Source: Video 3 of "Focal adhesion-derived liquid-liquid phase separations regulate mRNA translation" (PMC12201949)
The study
The authors express fluorescently tagged p130Cas, an adapter protein of integrin-mediated focal adhesions with long disordered regions, in cultured cells. They film where it goes and how it behaves, and test whether it has properties of liquid-liquid phase separation.

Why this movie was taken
It is part of the basic description of tagged p130Cas in living cells. An NIH3T3 mouse fibroblast, transiently transfected with EGFP-p130Cas (expressed above the endogenous level), was freshly plated on a fibronectin-coated glass-bottom dish. There is no drug treatment. Single panel, one channel, spinning disk confocal. The colours appear to be an intensity code, as in the paper's related figure: black/blue is low EGFP-p130Cas signal, yellow/white is high. Frames are 30 s apart; the printed clock runs from 0.0 to 147.5 min. Each time point seems to be stored twice in the file. Scale bar 10 µm.

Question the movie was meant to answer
How is p130Cas distributed in the cell over time, and how do bright p130Cas structures, including focal adhesions, behave relative to one another?

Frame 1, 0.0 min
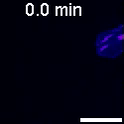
The fibroblast is gripping fibronectin through integrins, and the tagged p130Cas marks where that grip has been organised into adhesions. Only one lobe of the cell, about 6 µm across, lies in view; the rest is outside the field, and the bare substrate beyond offers it room to spread.

From other work, integrins that bind fibronectin cluster and recruit talin, vinculin, FAK and Src, which couple them to contractile actin. p130Cas docks there through its SH3 and C-terminal domains. Between these lies a long, disordered substrate domain whose tyrosines Src phosphorylates, creating sites for Crk that lead to Rac activation and protrusion. Disordered, multivalent proteins of this kind can also condense into droplets, so the movie asks whether bright p130Cas structures stay fixed as adhesions or also move, merge or separate.

At this moment p130Cas is split between a dim, diffuse cytoplasmic pool and a few enriched sites. Two roughly parallel streaks, 2–3 µm long, sit just behind the lobe's edge; their shape and shared orientation suggest adhesions aligned by actin tension. A more compact bright patch farther into the cell, cut off by the field boundary, could be an adhesion or a p130Cas assembly; a single frame cannot tell. Overexpression may enlarge the diffuse pool and favour assembly.

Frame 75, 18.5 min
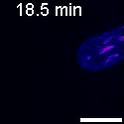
The fibroblast is extending a protrusion over the fibronectin and building new adhesions beneath it. The front barely moves for about 9 min while the lobe's lower flank bulges outward, then the tip advances about 4 µm in the next 9–10 min, probably driven by branched actin polymerisation.

The original adhesions stay nearly in place as the edge passes beyond them, as expected for integrin anchors. The middle one lengthens from about 2 to nearly 4 µm and gains p130Cas before the fast advance, consistent with maturation under actomyosin tension. Its upper neighbour brightens more modestly, then fades, suggesting turnover. p130Cas signalling through Crk and Rac could be aiding protrusion, but localisation alone cannot show this.

On the lower flank, p130Cas dots appear by 9 min and give way to a curved streak by 18.5 min. They may be nascent adhesions that elongated and joined; droplet-like fusion is not established. A new spot about 2–3 µm behind the tip probably marks another young adhesion.

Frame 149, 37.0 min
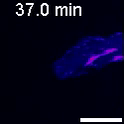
The fibroblast consolidates its grip, then advances again. The young p130Cas spot behind the tip grows within 3 min into an elongated adhesion about 2 µm long and keeps enriching until about 27.5 min, while the front barely advances. The tip then moves roughly 4 µm in 3 min and nearly stops. The freshly extended area is initially almost free of p130Cas clusters. By 34–37 min, faint spots lie behind the tip and small streaks along the upper margin, probably nascent adhesions. The lobe narrows behind the tip as both flanks draw in, suggesting contraction between anchored sites.

The new adhesion and the older middle one become joined by a thin p130Cas bridge from about 30.5 min. Both keep distinct bright cores and do not round up, so elongation along a shared actin bundle seems likelier than liquid-like coalescence. The middle and lower adhesions shift slightly inward, which could be sliding under tension or inner-end growth with outer-end loss. The faded upper adhesion is gone, supporting turnover.

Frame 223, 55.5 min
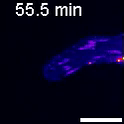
The fibroblast is moving its grip to newer adhesions while older ones shed compact p130Cas bodies. The faint p130Cas spots behind the tip seeded several streaks, clear by 43–46 min and about 2–3 µm long; they stay nearly in place as the tip creeps forward only about 2.5 µm. Upper-margin spots also grow into an elongated cluster by 52.5 min. This fits nascent adhesions maturing under actomyosin tension.

The bridged adhesion is still intact when a very bright punctum condenses at its inner core at 43.5–45 min. The punctum leaves the streak from 46.5 min, crosses nearly 2 µm toward the lower adhesion, and by 48.5 min cannot be told apart from that adhesion's own punctum, present since 42.5 min. Another appears beside the bridge's inner end by 49 min, stays about 1 µm from the lower puncta and fades by 52.5 min. The bridged adhesion then thins and fragments, leaving faint streaks and a punctum at its outer end. The lower margin had drawn inward by 40 min, so contraction probably contributes.

Puncta therefore form before their adhesion breaks up, and one is released. They look more droplet-like than adhesion-like, and purified p130Cas can phase separate (PMC8791637), so condensates are plausible; vesicles or compacted fragments remain possible. Fusion is not shown here, since the lower site again holds two bodies by 50.5 min.

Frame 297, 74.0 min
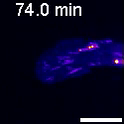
The fibroblast is gathering p130Cas into fewer, larger puncta. Near the field boundary, two very bright puncta lie about 1.2 µm apart at 63 min, touch at 64 min and form one broader, compact body by 64.5–65.5 min, which stays single to 74 min. Contact, joining and rounding are what liquid-like coalescence predicts; display saturation prevents showing that all the material was conserved, and one partner slipping out of focus is a less likely alternative. The lower-flank punctum dims by 58.5 min, suggesting p130Cas can redisperse.

Puncta also form within an adhesion that stays attached. The patch at the upper margin enriches from about 61.5 min and carries two puncta by 64.5 min and three by 67.5 min. The uppermost is no longer distinct by 71 min, while two others draw together from about 1.6 to 0.7 µm and touch by 74 min; another brightens at the outer end. Here actomyosin contraction could also draw adhesion subdomains together as the patch narrows, and these two have not become one.

The tip gains about 1 µm, holds until roughly 71 min, then advances again as both flanks spread. Young adhesions form behind it, consistent with renewed protrusion on established grip.

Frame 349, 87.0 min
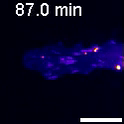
The fibroblast now separates a p130Cas punctum from an adhesion that stays in place, so the punctum is not simply the adhesion's compacted remnant. The outer punctum of the upper adhesion slides along it by 84.5 min and lies just off its flank by 87 min, dimmer, while the streak persists. Farther in, the touching pair becomes one elongated body by 80.5–82.5 min; a third punctum then closes in, leaving a two-lobed body. This strengthens the case for liquid-like coalescence, though the puncta are near the resolution limit and contraction could still pack them together.

The large inner punctum shifts about 2.5 µm between 80.5 and 82.5 min, then partly returns, still compact. It is therefore not substrate-anchored; a mobile condensate or a p130Cas-bearing vesicle would fit. A small punctum also appears in the protrusion at 82.5 min, away from obvious streaks later on.

The tip advances almost 3 µm while the upper flank bulges, then retracts raggedly after 80.5 min. The lower-flank adhesion shrinks as its margin draws in, probably through contraction and turnover.

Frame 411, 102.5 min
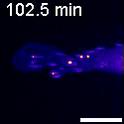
The fibroblast is moving p130Cas puncta rearward past anchored adhesions. What appears to be the protrusion's punctum travels about 6–7 µm inward, roughly 0.4 µm/min, and brightens. This pace falls within retrograde actin flow measured in the lamellum of other spreading cells (0.05–2.5 µm/min; PMC2535565), though vesicle transport is possible. As it reaches and passes the central adhesion, that adhesion thins to a faint remnant by 100–102.5 min, so the punctum may be taking up p130Cas released by disassembly; direct transfer is not shown.

The two-lobed body in the upper adhesion separates into two puncta by 91.5–92 min, beside the detached outer one. Four puncta lay along this adhesion at 80 min and three remain, so the earlier touching pair may have coalesced for good and only the latecomer has come away, although one could have dispersed. Three become two by 94.5 min as the dimmest disappears, through merger or loss. These two touch at 98.5–100.5 min, then part to about 1.7 µm, so contact need not end in fusion.

New puncta form at the outer ends of a young adhesion near the tip, from about 97 min, and a lower-flank adhesion, by 100.5 min. The tip gains about 2.5 µm while the upper flank retracts, leaving a neck, probably through contraction where old adhesions weakened. The large inner punctum leaves view at the field boundary, still very bright at 92.5 min.

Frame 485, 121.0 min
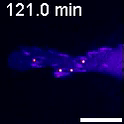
The fibroblast is letting p130Cas puncta leave adhesions that survive without them. The lower-flank punctum shifts about 2 µm inward and comes to lie beside its adhesion, which stays and enriches, so p130Cas there is not simply draining into the punctum. The outer upper punctum also moves about 1 µm toward the cell's midline, while its inner partner runs nearly 4 µm inward, dims and is gone by 108.5 min, through redispersal or loss from the focal plane.

The central punctum drifts about 1.4 µm tipward by 108.5 min, then turns back and crosses in small steps to the lower flank by 112.5 min. A reversal like this is hard to explain by steady retrograde flow alone. It and the lower-flank punctum start about 3.9 µm apart, come within 1.7 µm at 119.5 min and part again to about 2.7 µm, so nearness again does not lead to merging. On the way, the crossing punctum briefly darts to within about 2 µm of the upper one at 116 min and returns.

The front retracts raggedly by 105.5 min, then advances about 3 µm. The young adhesion's punctum fades, another brightens nearby from 111.5 min, and a new streak forms nearer the tip, consistent with renewed gripping.

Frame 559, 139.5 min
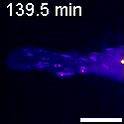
The fibroblast keeps p130Cas puncta roaming in both directions while most of its adhesions hold their place, supporting the view that the two assemblies behave independently. The punctum at the neck moves inward about 1 µm by 127 min, over 2 µm by 130 min, pauses, then runs more than 3 µm at 132.5–134.5 min, past upper-margin adhesions that stay nearly in place. It probably comes within about 1.2 µm of a large punctum that entered at the field boundary at 125 min, but by 136.5 min the two are over 3 µm apart, and it dims away by 139 min without a visible merger.

The punctum beside the lower-flank adhesion goes the other way, about 3.6 µm tipward by 130.5 min, to within 1.5–2 µm of the punctum behind the tip. It then returns about 2 µm inward, still separate. Opposite movements in one protrusion suit motor-driven transport or freely mobile bodies better than retrograde flow. Other lower-flank puncta cannot be followed reliably after 133 min. By 139.5 min the puncta left in the protrusion are much dimmer, including a close, still-separate pair, probably through redispersal, though focus could contribute.

The tip retracts raggedly by 124 min and largely stalls, then readvances about 2 µm after 136.5 min, with little net gain. The lower-flank adhesion endures, while an upper-margin streak shortens as its edge withdraws, consistent with local turnover.

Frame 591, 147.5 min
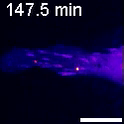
The fibroblast re-enriches a fading p130Cas punctum and lets it drift off an adhesion patch, so the recent dimming was partly transient. The spot near the base of the protrusion has been followed there for several minutes and regains full brightness within 30 s at 140 min. It is therefore probably the same body recondensing or returning to focus, not a new arrival. The large inner punctum was at the field boundary and most likely left view. The bright body looks elongated at 142 min, then compact, and shifts back and forth to end about 1.5 µm tipward. The adhesion patch stays behind and dims slightly; a loss of p130Cas to the punctum is unproven.

A smaller punctum appears behind the tip at 144.5 min, near where one faded about 10 min before, and moves almost 1 µm tipward, against the direction expected of retrograde flow. The lower-flank punctum fades while its adhesion persists, and the close pair gives way to a streak, probably through redispersal.

The tip fans out and reaches the field boundary by about 143–144 min, so its full gain cannot be measured, while the lower margin behind it draws in and the upper flank bulges. Throughout, p130Cas adhesions remain comparatively anchored while puncta form, roam and vanish. The inner pair that joined near 64 min is the best case for coalescence, but most later contacts ended apart.

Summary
The fibroblast crawls by gripping fibronectin through integrin adhesions, extending past them, then building new ones and dismantling old ones. Its protrusion advanced at least 23 µm, reaching the field boundary by about 144 min, in bursts separated by stalls and ragged retractions. From other work, actin polymerisation drives such protrusion, actomyosin tension matures adhesions, and phosphorylated p130Cas promotes Rac activity; this movie shows only where p130Cas goes.

At first p130Cas was diffuse and in elongated adhesions, which lengthened and became joined by a bridge by 30.5–37 min. From about 43 min, compact, very bright puncta formed in the bridged and lower-flank adhesions, and one left the still-intact bridged adhesion at 46.5–48 min. Two inner puncta joined at 63–65 min. From 84.5 min, puncta slid along or off adhesions that persisted. Between 87 and 102.5 min one apparently travelled 6–7 µm inward. Four puncta were present in the protrusion at 121 min, most had dimmed or gone by 139.5 min, and one regained its brightness at 140 min.

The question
The movie largely answers how p130Cas is distributed. It occupies three pools: diffuse cytoplasm, elongated adhesions and, later, compact puncta. Adhesions stay nearly in place while they grow or disassemble (0–55.5 min). Puncta form in or beside adhesions (43–67.5 min), leave them (46.5–48, 84.5–87 and 108.5–121 min), and move, dim and reappear (121–147.5 min). So the two structures are spatially linked but behave differently.

Puncta can apparently coalesce: the inner pair met and became one compact body that stayed single for about 10 min, and four puncta in the upper adhesion at 80 min were three by 92 min. A companion movie from the same study shows two cytoplasmic puncta doing this clearly. Contact is not sufficient: two puncta that touched at 98.5–100.5 min parted, and later approaches to 1.2–2 µm also ended apart. In other companion movies, puncta also carry paxillin or FAK. One overexpressing cell, near the resolution limit and with saturated puncta, cannot prove that they are liquid or where their p130Cas comes from.

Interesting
1. Puncta move both inward (127–134.5 min) and tipward (121–130.5 min, and after 144.5 min), and one reversed. This argues against retrograde actin flow alone and suggests motor-driven transport or a freely mobile body. I am fairly sure of the motion, less of the cause. Test: faster imaging with microtubule and vesicle markers, then nocodazole or myosin inhibition.

2. Puncta appear only after about 43 min, when adhesions are already established. A concentration threshold, spreading stage, signalling or tension could trigger them, or earlier ones may lie outside the field. Confidence is low. Test: whole-cell imaging at endogenous expression, with Src inhibition or a substrate-domain phosphorylation mutant.

3. Adhesions can persist after puncta leave, and the lower-flank one even enriched by 121 min. p130Cas may therefore exchange independently between the two. I am fairly sure of the persistence, unsure of the exchange. Test: photoconvert p130Cas in an adhesion or a punctum, with paxillin co-imaged, and measure FRAP in each.

